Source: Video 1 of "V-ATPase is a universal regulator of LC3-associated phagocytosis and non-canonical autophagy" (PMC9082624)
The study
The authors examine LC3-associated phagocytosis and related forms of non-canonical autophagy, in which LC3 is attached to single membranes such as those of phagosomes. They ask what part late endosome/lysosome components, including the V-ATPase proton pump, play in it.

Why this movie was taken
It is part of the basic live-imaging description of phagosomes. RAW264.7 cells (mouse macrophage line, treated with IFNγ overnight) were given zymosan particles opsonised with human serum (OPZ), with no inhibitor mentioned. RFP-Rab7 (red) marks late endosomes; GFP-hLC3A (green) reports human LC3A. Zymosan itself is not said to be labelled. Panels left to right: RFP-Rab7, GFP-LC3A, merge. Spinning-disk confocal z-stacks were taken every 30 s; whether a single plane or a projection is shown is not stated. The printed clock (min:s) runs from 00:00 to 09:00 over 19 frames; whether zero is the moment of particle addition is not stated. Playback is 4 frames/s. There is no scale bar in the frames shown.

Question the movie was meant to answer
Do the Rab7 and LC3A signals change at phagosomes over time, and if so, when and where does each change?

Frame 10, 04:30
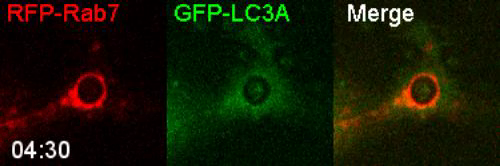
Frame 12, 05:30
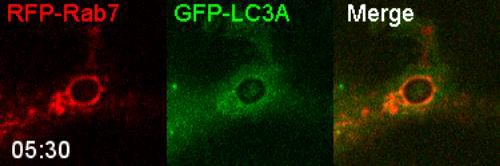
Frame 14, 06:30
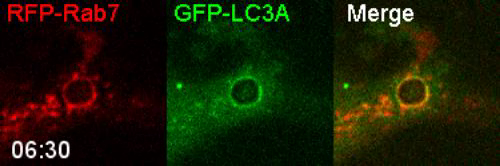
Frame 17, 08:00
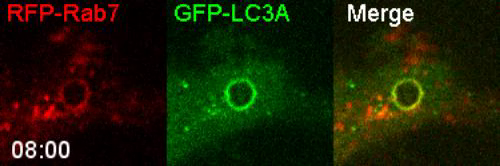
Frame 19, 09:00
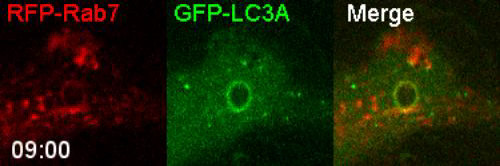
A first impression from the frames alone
Rab7 leaves the phagosome membrane while LC3A builds on it. Seen: Rab7 forms a full ring from 02:30 to 05:30. A weak LC3A rim is clear at 06:00, when Rab7 starts to fade. LC3A peaks near 08:00 and Rab7 is barely visible on most of the rim by 09:00, while Rab7 bodies nearby stay bright. Opposite changes on one membrane argue against focus loss or bleaching alone. Inference: either LC3A lipidation brings in something that removes Rab7 (such as an LC3-binding Rab7 GAP), or both follow one upstream event such as full acidification. The background predicts LC3A arrival but not Rab7 departure. With 30 s sampling and one phagosome, order and cause are unresolved.

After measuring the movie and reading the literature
Rab7 thins on one phagosome as LC3 builds
On the single engulfed particle in this movie (1 of 1), the late-endosome marker Rab7 fell by about half while LC3 built up on the same membrane; which came first, what caused it, and whether other particles do the same are all untested.

A macrophage that swallows a zymosan particle dresses the phagosome first with late-endosome proteins and then, in LC3-associated phagocytosis, with LC3. The question is whether Rab7 leaves as LC3 builds. What follows rests on one phagosome in one cell, and the tests that would show cause (phagosomes without LC3, ATG16L1 mutants, many events aligned) cannot be run from these files.

Seen: Rab7 ring contrast climbs to 132 at 04:30 and is 66 at 08:00 and 32 at 09:00, while LC3A goes from 29 to 111 between 04:30 and 08:00. A contour method agrees. Comparing 03:30-04:30 with 07:00-08:00, peak Rab7 falls in all four sectors: 58% beside the docked Rab7 cluster, 47% at the bottom, 47% on the opposite side and 31% at the top. By ring contrast the top barely falls, so even loss is not shown.

Three things count against a strong reading. First, the order is unresolved. I tested it, and at 05:30 the difference between Rab7 lost and LC3 gained runs from -0.18 to 0.67. Second, in the last minute both markers fall and the ring shrinks, so that stretch is not opposite change. Third, loss is greatest where a cluster of Rab7 bodies breaks up, so part may be vesicles pulling away. Rab7 bodies elsewhere stay bright, but the cell is also spreading into view.

No other movie carries Rab7 (0 of 2). In Video 2, also one phagosome, LAMP1 on the rim does not fall while LC3 builds, although that signal is partly saturated and an earlier misplaced contour gave a fall relative to the lumen.

Inferred: ordinary maturation, with Rab7 removed or not renewed, and LC3 arriving in the same window. An LC3-recruited Rab7 GAP has precedent on autophagosomes and is not excluded by timing, but lysosomes undergoing LC3 conjugation after damage keep active Rab7. No GAP or pH is imaged here.

The paper describes Rab7 arrival before LC3. Fig. 1a stops at about movie 06:30 with the ring still clear, and Fig. 1c times onset from 10 phagosomes; I found the loss neither described nor plotted. Removal of Rab7 from late endosomes by SKIP-recruited TBC1D15 is the nearest opened result. In Dictyostelium, phagosomal Rab7 lasts at least 50 minutes. What is left as new is one timed example of partial Rab7 loss on an LC3-acquiring phagosome: real, modest, and a reason to align many events.

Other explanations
A. Docked Rab7 vesicles or membrane separate from the phagosome. For: largest loss is on the cluster side (-58%), the top loses least (-31%; only slightly by ring contrast), and the cluster breaks into puncta at about 05:30-08:00. Against: the opposite side also loses 47%. About 0.25; can coexist with maturation.
B. LC3 recruits a Rab7 GAP. For: LC3 recruits Armus, a Rab7 GAP, to autophagosomes (PMC3898768); order here does not exclude it. Against: on damaged lysosomes undergoing CASM, VPS13C recruitment requires active Rab7 there, so LC3 conjugation does not generally strip Rab7 (PMC12583604). About 0.15. No GAP is imaged.
C. Focus shift, shrinkage or bleaching. For: both rings fall after 08:00, the cell spreads, display scaling is unknown. Against, before 08:00: LC3 rises almost fourfold while Rab7 halves, with radius 15.1 to 13.9 px. About 0.15 as the main cause before 08:00; likely contributor afterwards.
D. Full acidification as upstream trigger: untested here; the paper places significant acidification after LC3 recruitment.

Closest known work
Nearest opened: PMC7073467 (opened in part): Arl8b-SKIP-HOPS recruits TBC1D15 to remove Rab7 from late endosomes. Same: Rab7 leaves a maturing membrane. Different: endosomes, no LC3, no phagosome. Left as new: one example, timed, of partial Rab7 loss on an LC3-acquiring phagosome.
PMC9082624 (source, opened): same movie, arrival only in the passages read.
PMC3898768 (opened in part): LC3 recruits the Rab7 GAP Armus; autophagosomes, not phagosomes.
PMC12583604 (opened in part): CASM on damaged lysosomes; a Rab7-binding protein leaves, but not through loss of Rab7 binding sites.
PMC13143211 (opened in part): Dictyostelium phagosomes keep Rab7A at least 50 min; no LC3.
PMC3335809 (opened in part): RAW264 Fc-receptor phagosomes, Rab7 arrival; departure not found in passages read.
PMC3972680 (opened in part): fly hemocytes, fixed, Rab7+ phagosomes at 15-45 min.
PMC13155314 (opened, only reference-list hits) and PMC5813257 (opened in part): no Rab7 kinetics seen. PMC150733 could not be opened.

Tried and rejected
Rejected on my own test: the claim in my first draft that Rab7 starts to fall before LC3 builds; arc bootstrap intervals include zero. A check gave no output. The first V2 contour missed the LAMP1 ring and was replaced. LC3 signal relative to the lumen was not used for onset, because the dark particle makes cytosol look like a ring. The last minute was not counted as Rab7-specific. V3 has no Rab7. Ten searches found no direct report of Rab7 exit from LC3-positive phagosomes in the open collection; paywalled work is not excluded.

